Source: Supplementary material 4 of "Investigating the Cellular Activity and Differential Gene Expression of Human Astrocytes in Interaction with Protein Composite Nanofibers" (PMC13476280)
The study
The authors electrospin nanofibers from polycaprolactone (PCL), alone or blended with collagen (CO), soy protein isolate (SPI) or both, collect them in random or aligned orientation, and examine the viability, cell cycle, marker staining, migration and gene expression of human fetal astrocytes grown on them in culture.

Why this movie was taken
It is one of four example recordings for the migration analysis, which includes random and aligned fibers; this one is aligned CO/SPI/PCL. Cells grew on the fibers for two days and were then labeled live with wheat germ agglutinin conjugated to Alexa Fluor 488, shown here in grey (bright = label). Single panel, widefield fluorescence at 37 °C with CO2. Colored dots and lines are tracking marks added by the authors, one color per tracked cell, with colors reused. Images were taken every 5 min for 3 h; the file has 36 frames. No clock or scale bar is visible in the frames supplied. The black corner is not explained.

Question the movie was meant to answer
How do fetal astrocytes on aligned CO/SPI/PCL nanofibers move over three hours, in what directions and how far?

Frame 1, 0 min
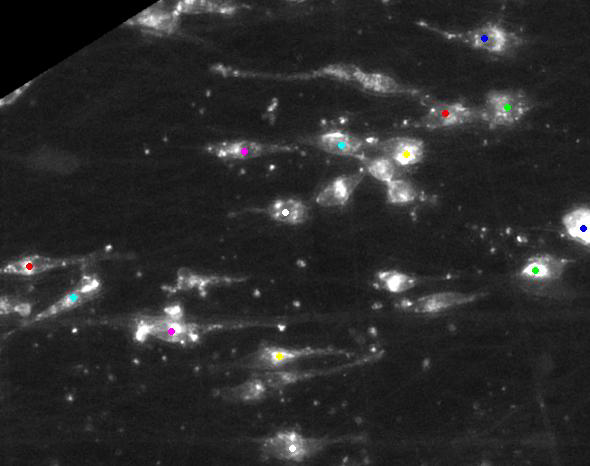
These are human fetal astrocytes crawling over a sheet of aligned nanofibers, in which collagen and soy protein probably offer adhesion sites that bare PCL lacks. Migrating astrocytes are known to extend a leading process, anchor it through integrins, and pull the cell body forward with actomyosin while the rear lets go. On parallel fibers, adhesions and cytoskeleton tend to line up with the substrate, an effect called contact guidance. The recording tests whether this alignment channels movement, and how far cells travel in three hours.

Wheat germ agglutinin binds sialic acid and N-acetylglucosamine on surface glycoproteins and is then taken up, so the grainy signal inside cell bodies probably combines membrane with endocytic vesicles.

After two days, many astrocytes are already polarized: spindle-shaped bodies send one or two thin processes along a shared axis, presumably that of the fibers, which are barely visible themselves. Guidance is incomplete, since one slender cell lies obliquely and several compact cells touch in a small cluster, where contact could restrain movement. A very bright, compact cell, cut off by the field's edge, still has a dimmer, tapering margin and a fine strand along the shared axis, so it is not fully rounded; it may be loosely attached, dying or entering division. Labeled specks between cells could be shed membrane or lectin aggregates. A single frame establishes shape, but not yet direction or speed.

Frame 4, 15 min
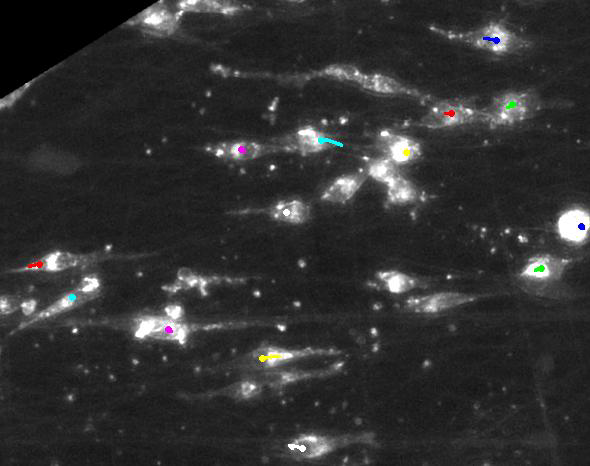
Contact guidance is probably setting an axis for these astrocytes but not a direction. The cell beside the cluster travels about two thirds of a body length along the shared axis, drawing out fine strands that still reach its neighbors, while the bottommost cell and the spindle cell above the oblique one move the opposite way. Labeled specks between the cells stay put, so this is migration rather than stage drift. The tracking dots trail or miss some cell bodies, making the drawn paths only approximate.

The spindle cell lengthens its leading process before and while its body advances, as expected if new adhesions provide traction for actomyosin. In the lower pair a long process is withdrawn at one end while a thin one extends at the other and the labeled masses shift only slightly. That could be one astrocyte reversing its polarity, or two overlapping cells.

The very bright cell rounds up between 10 and 15 min. Its tapering margin disappears, it becomes a smooth disc and it moves into view, still joined to a fine strand along the fiber axis. Loss of adhesion with cortical actomyosin tension would do this, either at entry into mitosis or as the cell detaches.

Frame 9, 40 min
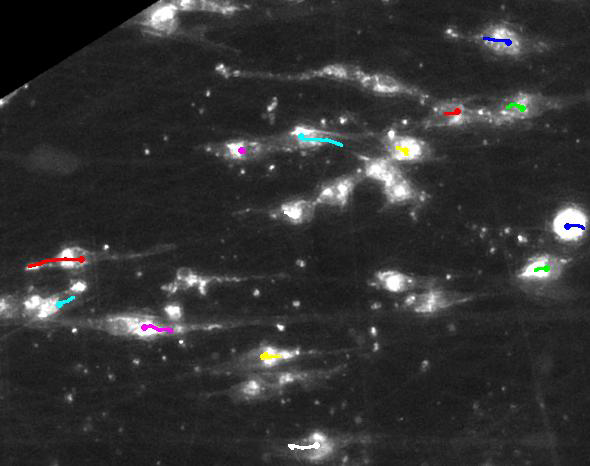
Astrocytes are advancing in bursts, probably because adhesion at the rear limits them as much as traction at the front. Next to the oblique cell, a compact, many-cornered astrocyte draws in one rear corner from 10 min while its front barely shifts. Between 25 and 30 min it abruptly slims into a spindle, then glides along the fiber axis. Release of old adhesions under actomyosin tension would explain this. In that step a dim oval, probably the nucleus, comes to lie ahead of the vesicle-rich mass, the arrangement the opposite-moving spindle cell showed earlier. The topmost tracked astrocyte shortens its tail as its body advances, while the bottommost cell pauses after 20 min.

The oblique cell slides along its own tilted axis, leaving a bright rear knob, until it crowds a compact neighbor, so local anchorage can override alignment. The cell that moved off the cluster has nearly stalled beside its next neighbor, with fine strands still running back to the group, while a nearby astrocyte joins the cluster as the gap closes. Contact or those strands may hold cells, though pausing could also be spontaneous. The very bright cell remains round and undivided.

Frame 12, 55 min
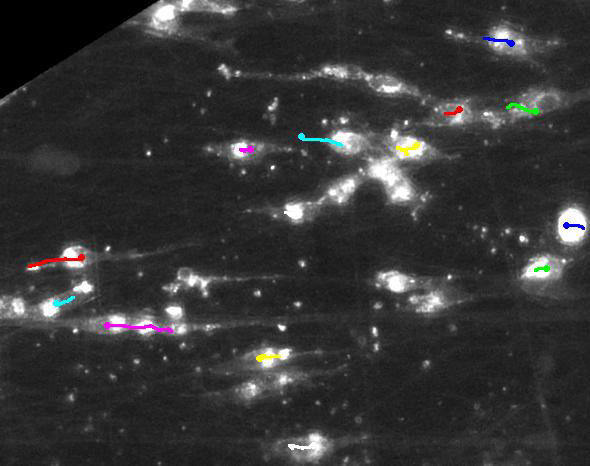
The astrocyte that had stalled after moving off the cluster now reverses. It stays stretched until 50 min, with fine strands running back to the cluster, then within one step its body rounds up and jumps back most of a body length. Loss of its far adhesions, with the cell's own actomyosin shortening the strands, would explain this recoil; its tracking dot has not yet followed, so the track lags the reversal.

Elsewhere advance continues along the axis. The upper astrocyte near the far edge glides forward with a dark, probably nuclear oval in front and vesicles strung behind, while the long spindle cell stretches its label into separate clumps. The cell above the oblique one lengthens its leading process while its body barely moves, so protrusion and body advance are separate steps.

The very bright cell becomes oval across the fiber axis at 55 min. This could be early anaphase, but no furrow shows, and a shape change in a loosely attached cell remains possible.

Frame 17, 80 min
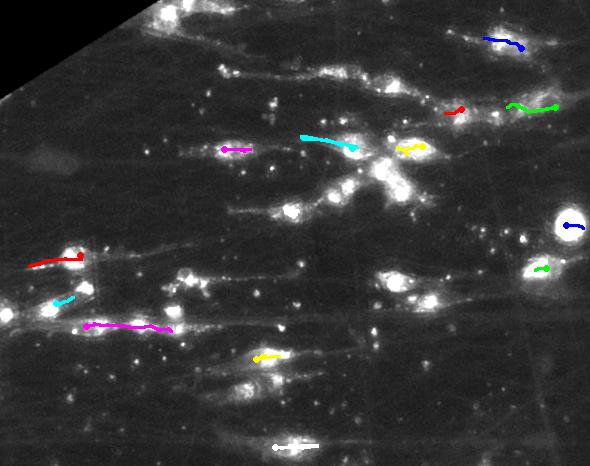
The bottommost astrocyte reverses its polarity. It had paused since 20 min; from about 60 min its body creeps back along the axis and by 80 min is near its starting place, while a faint protrusion grows ahead of it and the old process on the other side fades. A new front and loss of the old one would explain the turn; no neighbor is in view to cause it. The long spindle cell keeps its direction, showing persistence.

The recoiled astrocyte does not spring out again: after the fast jump it settles closer against the cluster, as expected once stored tension is spent, and its tracking dot catches up by 60 min. The next neighbor, beside which it had stalled, now elongates the other way, spreading vesicles into its front as its body shifts away from the cluster. Release from contact or a pull could have allowed this, but timing alone cannot prove it.

At the cluster's outer end, an astrocyte lengthens again the thin process it has held along the fiber axis while its body hardly moves and its bridge to the group persists, so traction may be building against cell-cell adhesion.

The very bright cell, still oval at 65 min, becomes round again without a furrow, which argues against anaphase at 55 min.

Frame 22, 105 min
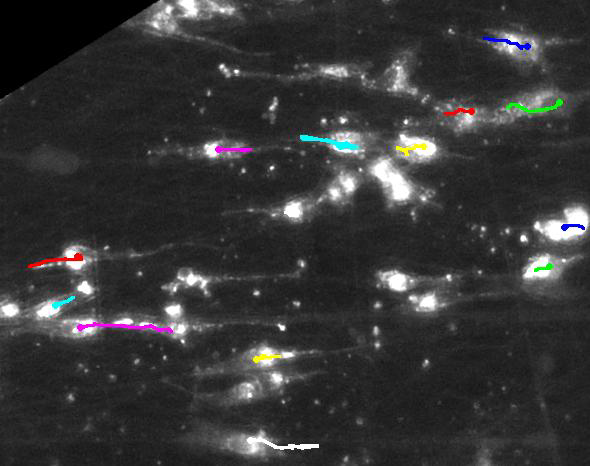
The very bright cell probably divides. It stays a smooth disc, with no neighbor touching it, through 90 min. By 95 min it is two touching lobes set obliquely to the fibers, with a combined outline about 1.2 times the disc's, close to that expected when one sphere becomes two of half the volume. By 105 min the nearer lobe sends a point along the line of the fine strand kept while the cell was round. In other cells, strands left at mitotic rounding guide daughters as they re-spread [PMC7614879]. Saturated label hides chromosomes and most of the furrow, so a large bleb is not excluded.

The bottommost astrocyte advances about a body length in its new direction, behind a faint, broad front that probably supplies traction. The topmost astrocyte drops a labeled bead: its tail still reaches the bead at 80 min but not at 90, and the bead stays put as the body moves on. Such beads on rear strands resemble migrasomes, which this lectin labels [PMC6389894], though this one's contents are unknown.

The recoiled astrocyte flattens and edges away from the cluster until about 95 min, then stops. Along the upper strand, one astrocyte turns from spindle to triangle as it pushes a broad protrusion across the fibers, another lapse in contact guidance.

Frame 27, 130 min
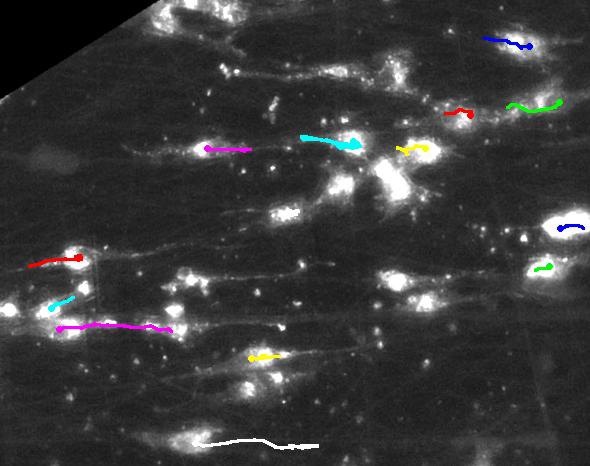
The bottommost cell, with no contacts in view, is now the fastest: it advances in every step and covers over a body length, narrowing into a tapered front. The next neighbor also continues away from the cluster, lengthening its leading process. Freedom from neighbors may favor such persistence.

The astrocyte at the cluster's outer end converts little of its protrusion into movement. Its thin process was already out while the body sat compact; by 115 min a broader sheet spreads at its base, and by 120 min the vesicle-filled body elongates and shifts outward by only about a fifth of its length, then holds. The bridge to the group looks fainter but persists, so traction is probably stretching a cell-cell contact that still resists. The recoiled astrocyte does the reverse, drawing up and edging back toward the cluster by 120 min, so its outward retreat was only temporary.

The very bright cell's two lobes spread along the fibers and press together, and the notch between them grows shallow by 125 min as one lobe runs into the field's edge. Two daughters re-spreading side by side would look like this; with saturated label, a merged outline does not show that they are one cell.

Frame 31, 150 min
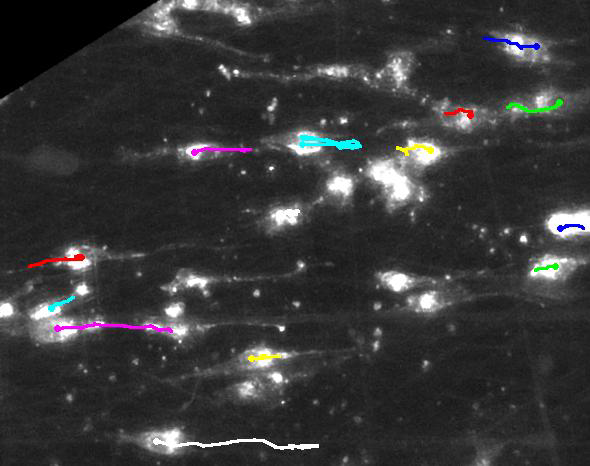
The astrocyte that once recoiled now leaves the cluster again, by a different mechanism. It starts compact beside the group, then shifts outward in every step through 145 min and slows by 150 min, covering about a body length behind a faint, broad front that spreads along the fibers. Such steady progress fits ongoing protrusion, new adhesion and actomyosin pulling, whereas its return at 55 min was one elastic-looking snap. I see no clear strand back to the group now, only faint haze. Its path nearly retraces itself, so distance traveled far exceeds net displacement. Ahead of it, the next neighbor still moves away, keeping the lane open.

The cluster's outermost astrocyte does not follow through: its thin process fades or withdraws, a broad sheet spreads obliquely, and its body barely advances while the bridge persists. The bottommost cell keeps its direction but slows, its steps shrinking by 150 min. The very bright pair is still joined along the fibers, but from about 140 min a shallow waist reappears between the inner lobe and the part at the field's edge.

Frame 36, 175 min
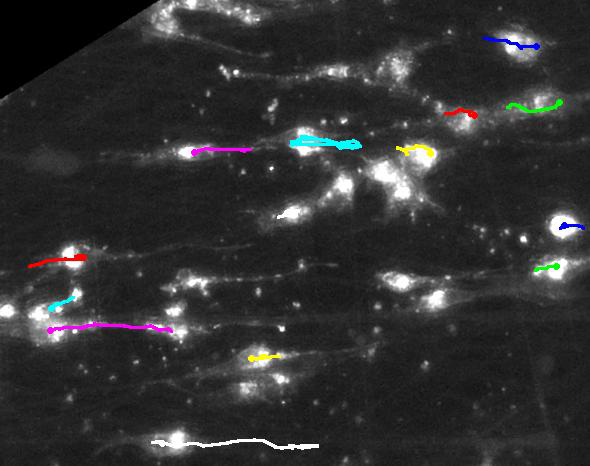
The very bright pair parts, which fits daughters completing their separation. The waist between them deepens by 160 min, and by 165 min a compact, smooth cell stands apart from a bright edge at the field boundary, which is gone from view by 170 min, so the two move apart along the fiber axis. Together with the earlier rounding and split into two lobes, this makes division the likeliest reading, although no chromosome marker confirms it.

The bottommost astrocyte finally loses its persistence: it stalls, then its body slips slightly backward by 170 min while a thin process stays ahead, as if front traction failed. The spindle cell above the oblique one also slips back slightly, although its long leading process remains. The formerly recoiled cell stalls, whereas its next neighbor still creeps away. The cluster's outermost astrocyte slims toward its bridge and edges back, so contact tension seems to be winning, while an inner cluster cell sends an oblique process across the fibers.

Over these three hours, most cells kept to one shared axis, presumably that of the fibers, but each cell's direction, contacts and adhesion probably set its distance.

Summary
Fetal astrocytes probably move on these fibers by extending a process, anchoring it and pulling the body forward as rear adhesions release. Most keep to one axis, presumably that of the fibers, without a fixed direction. Astrocytes head both ways along it from 15 min, some in bursts: one cornered cell slims and glides after 25 min. The spindle cell above the oblique one advances by 40 min, then largely stalls while its leading process keeps lengthening. One astrocyte moves off the cluster trailing strands, snaps back at 55 min and leaves again more steadily by 150 min. Most clustered cells travel little, consistent with restraint by contact. The bottommost astrocyte moves one way until 20 min, pauses, turns back from about 60 min, travels fast through 130 min and stalls after 150 min. The very bright cell rounds at 15 min, splits into two lobes by 95 min and separates into two bodies by 165 min, most likely a division. One lobe re-spreads along a strand kept through rounding.

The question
Partly. Tracked astrocytes move mainly along the shared axis, toward both ends, and at least two reverse. The oblique cell and some protrusions depart from it. Net displacement ranges from under one body length, in clustered and stalled cells, to roughly two in the bottommost and long spindle cells; the twice-departing cell travels much farther than its net shift. The tracks at 40, 80, 130 and 175 min show this best. Without a scale bar, I cannot give micrometers or speeds, and dots sometimes lag the bodies. One field of 14 tracks cannot isolate the effects of alignment, collagen or soy protein. The companion recordings urge caution: as labeled, tracks on random CO/SPI/PCL also run along one axis, while those on aligned SPI/PCL scatter.

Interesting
First, the 55 min snap suggests that strands to neighbors store tension. I am moderately confident of recoil, less so of its cause. Laser-cutting a strand, or inhibiting myosin II, while imaging actin and cadherin would test this.

Second, the topmost astrocyte leaves a labeled bead behind: its tail reaches the bead at 80 min, has let go by 90 min, and the bead stays put to the end. In other cells, rear strands break and release migrasomes [PMC5674152], which this lectin labels [PMC6389894]. I am confident that material was left, not of its identity. A clump behind the long spindle cell may be similar, or belong to another cell. A tetraspanin-4 reporter, a cytoplasmic dye and electron microscopy could decide.

Third, the spindle cell's leading process nearly doubles in length from 40 to 130 min while its body shifts only about a quarter of its length, so protrusion and nuclear transport may be separately controlled. I am fairly sure of the uncoupling, not the cause; imaging nucleus, microtubules and paxillin, with myosin or dynein inhibition, could show whether body pulling or rear adhesion is limiting.

